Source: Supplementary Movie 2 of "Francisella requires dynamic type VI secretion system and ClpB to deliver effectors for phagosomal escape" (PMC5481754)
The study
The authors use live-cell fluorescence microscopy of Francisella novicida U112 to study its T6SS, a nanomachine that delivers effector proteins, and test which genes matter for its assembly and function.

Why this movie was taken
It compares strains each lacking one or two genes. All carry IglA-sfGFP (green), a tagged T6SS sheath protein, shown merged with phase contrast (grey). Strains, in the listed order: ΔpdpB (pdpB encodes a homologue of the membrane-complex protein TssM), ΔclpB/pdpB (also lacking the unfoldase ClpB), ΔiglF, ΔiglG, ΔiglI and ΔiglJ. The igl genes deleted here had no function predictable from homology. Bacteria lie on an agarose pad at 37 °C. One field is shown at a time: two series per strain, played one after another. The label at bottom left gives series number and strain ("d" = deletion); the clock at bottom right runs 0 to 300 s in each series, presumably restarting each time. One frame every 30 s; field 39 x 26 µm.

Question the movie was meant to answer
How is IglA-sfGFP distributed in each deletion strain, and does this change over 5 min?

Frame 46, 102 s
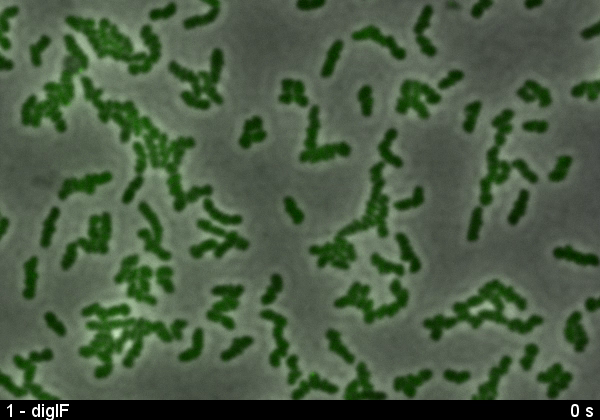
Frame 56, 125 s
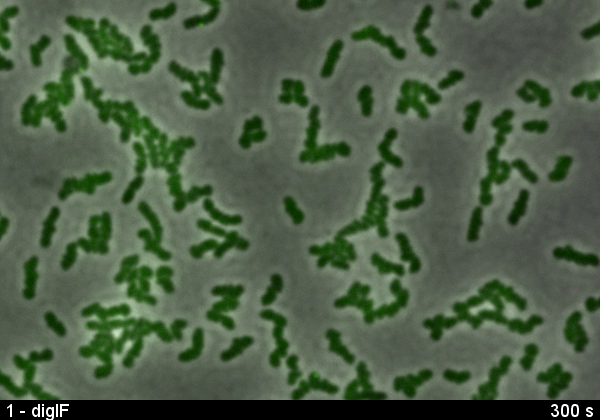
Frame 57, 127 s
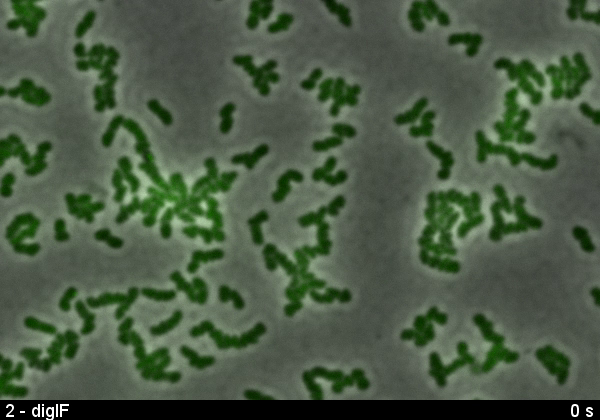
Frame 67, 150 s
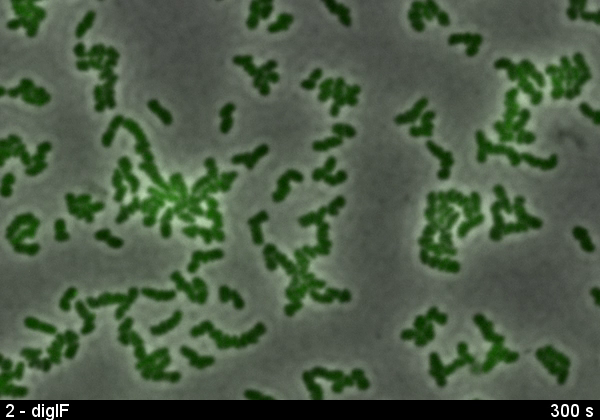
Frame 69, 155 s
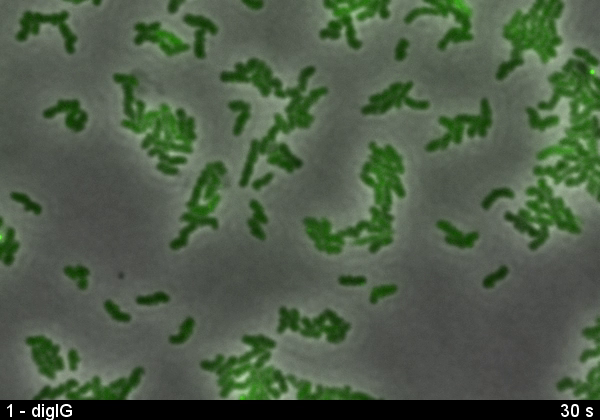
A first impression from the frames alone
A patch condenses at nearly constant total signal, then dissolves: an independent ΔiglF contraction candidate. Seen: a slightly elongated IglA patch at 0 s becomes a compact spot by 30 s. Its peak nearly doubles while its summed signal barely changes; it is faint by 150-180 s and indistinct from 210 s. Inference: tighter packing of IglA already present fits contraction better than subunit addition, and the clearing fits ClpB. It is a second event in a separate field, so the first is less likely to be a fluke. A patch moving into focus could mimic the change, though constant summed signal argues against that.

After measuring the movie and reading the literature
Rare sheath shortens and dissolves without IglF
In one cell out of roughly 300 lacking the gene iglF, a short bar of secretion-machine sheath became shorter and brighter within 30 s with almost no change in total signal and then dissolved over about two minutes, as normal sheaths do; the paper already counts such rare events.

What could not be tested comes first. With one plane every 30 s, a sheath tipping end-on cannot be excluded, and ClpB's part cannot be tested because no ΔiglF/ΔclpB strain exists here.

Francisella's T6SS sheath extends from a cell pole, contracts abruptly, and is dismantled in 2-3 minutes. The first reader proposed that one IglA patch in the second ΔiglF field contracts and dissolves.

The event is real: one event in one field, and by far its largest change. Fitted length falls from 549±33 to 422±20 nm between 0 and 30 s, amplitude rises 46%, and integrated signal changes by 2%. Other estimates are looser: a small-disc net rises 16% and the green fit volume is unstable. 'Nearly doubles' is too strong. The spot fades from about 150 s and is gone by 240 s.

The most useful evidence is the host cell's cytosol. It is already depleted at 0 s, is no more depleted when the spot brightens, and refills as the spot dissolves. That fits material already polymerised, packed tighter and then returned to the pool. Other cells and a reference spot stay steady, against focus drift.

Real contractions look alike: 9 of 10 wild-type series contain a shortening step to 0.51-0.77 of the length. This event, at 0.77, sits at the weak edge. In the other ΔiglF field a patch extends to 535 nm, then becomes 366 nm, although its signal rises 20% at that step. So 2 of 2 ΔiglF fields show a shortening patch, one of them cleanly.

At 30 s sampling, condensing followed by fading was found in 17 of 245 wild-type foci and in none of 331 foci in strains lacking ClpB, PdpB or both; the event passes the same rule, whose thresholds I set after seeing it. Condensing alone is not specific: 3 of 60 pdpB-null foci show it. My decay-time comparison failed its control, since ΔclpB gave similar times, so I do not use it.

I conclude that this is a residual, ordinary contraction and disassembly cycle (about 83%). The claim covers this one cell, with supportive behaviour in a second.

The paper has largely said so: about one dynamic sheath assembly per 400 ΔiglF cells, citing this movie. My cell estimate, 290-390, agrees. Its ΔiglF sheath images are stills, and the figures I opened show no ΔiglF time-lapse. What remains new is a measured example suggesting that a sheath started without IglF can finish normally.

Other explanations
1. Tilt or end-on rotation of an uncontracted sheath, about 9%. Shortens and brightens the projection at constant sum; the spot moves up to about 3 px between frames. It does not predict dissolution and refilling, but cannot be excluded in one plane at 30 s.
2. Growth by subunit addition, about 3%. Predicts more cytosolic depletion from 0 to 30 s; none seen. A whole-cell sum would be constant here too, so the first reader's sum argument is weak alone. The small-disc rise of 16% slightly favours some addition.
3. Non-specific focus, about 3%. ΔpdpB and ΔclpB/ΔpdpB foci show the condensing step in 3 of 60, but none then fades by my rule. Some ΔclpB/ΔpdpB sites do lose signal at a fixed position (e.g. 76 to 3), which I did not trace and which could be wandering foci.
4. Focus drift, about 1-2%. Other cells, the reference spot and phase are steady.
5. Compression or first-frame artefact, under 1%: far above the null, though frame 57 is noisier.

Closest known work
- PMC5481754 (source, opened): nearest. Same strain and movie, rare dynamic assemblies counted. Left as new: only the length, intensity and cytosol-refilling measurement of one such event.
- PMC5924787 (review, passages opened): says iglF is required for assembly and suggests IglF may be a PAAR-associated effector; the passages read do not mention residual events.
- PMC7545191 (V. cholerae, passages opened): sheaths still assemble in membrane-complex and baseplate mutants, but in a non-contractile background, so contraction was not examined there.
- PMC5014421 (IglG as PAAR-like, passages searched): no ΔiglF sheath imaging in the passages returned.
- PMC10715212 and PMC8668125: search abstracts only, not opened.

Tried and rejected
Focus, drift and bleaching: no matching change elsewhere.

Decay time as evidence: withdrawn; ΔclpB gives similar values, even though its sheaths are not disassembled (Fig. 3).

Constant whole-cell sum as evidence: not discriminating by itself.

Condensing step alone: also found in 3 of 60 pdpB-null foci.

Other candidates: ΔiglF field 1 at x317, y376 only flickers. ΔiglG foci appear and fade, or shrink gradually from 369 to 290 nm, without a clear extended stage. ΔiglI and ΔiglJ foci (7) pass neither part of the rule. Bright ΔpdpB series 2 was too saturated to test.

The wt2 jump was mis-localised (385 to 502 nm, no shortening) and counts as the 1 of 10 not showing the step. Wild-type jumps were chosen as the largest rise per series, so the 9 of 10 shows what contraction looks like, not how often it occurs. In a check the nine peak rises are about 20-41% with sums within 7%.

Second-moment widths on green excess were diluted by neighbours.

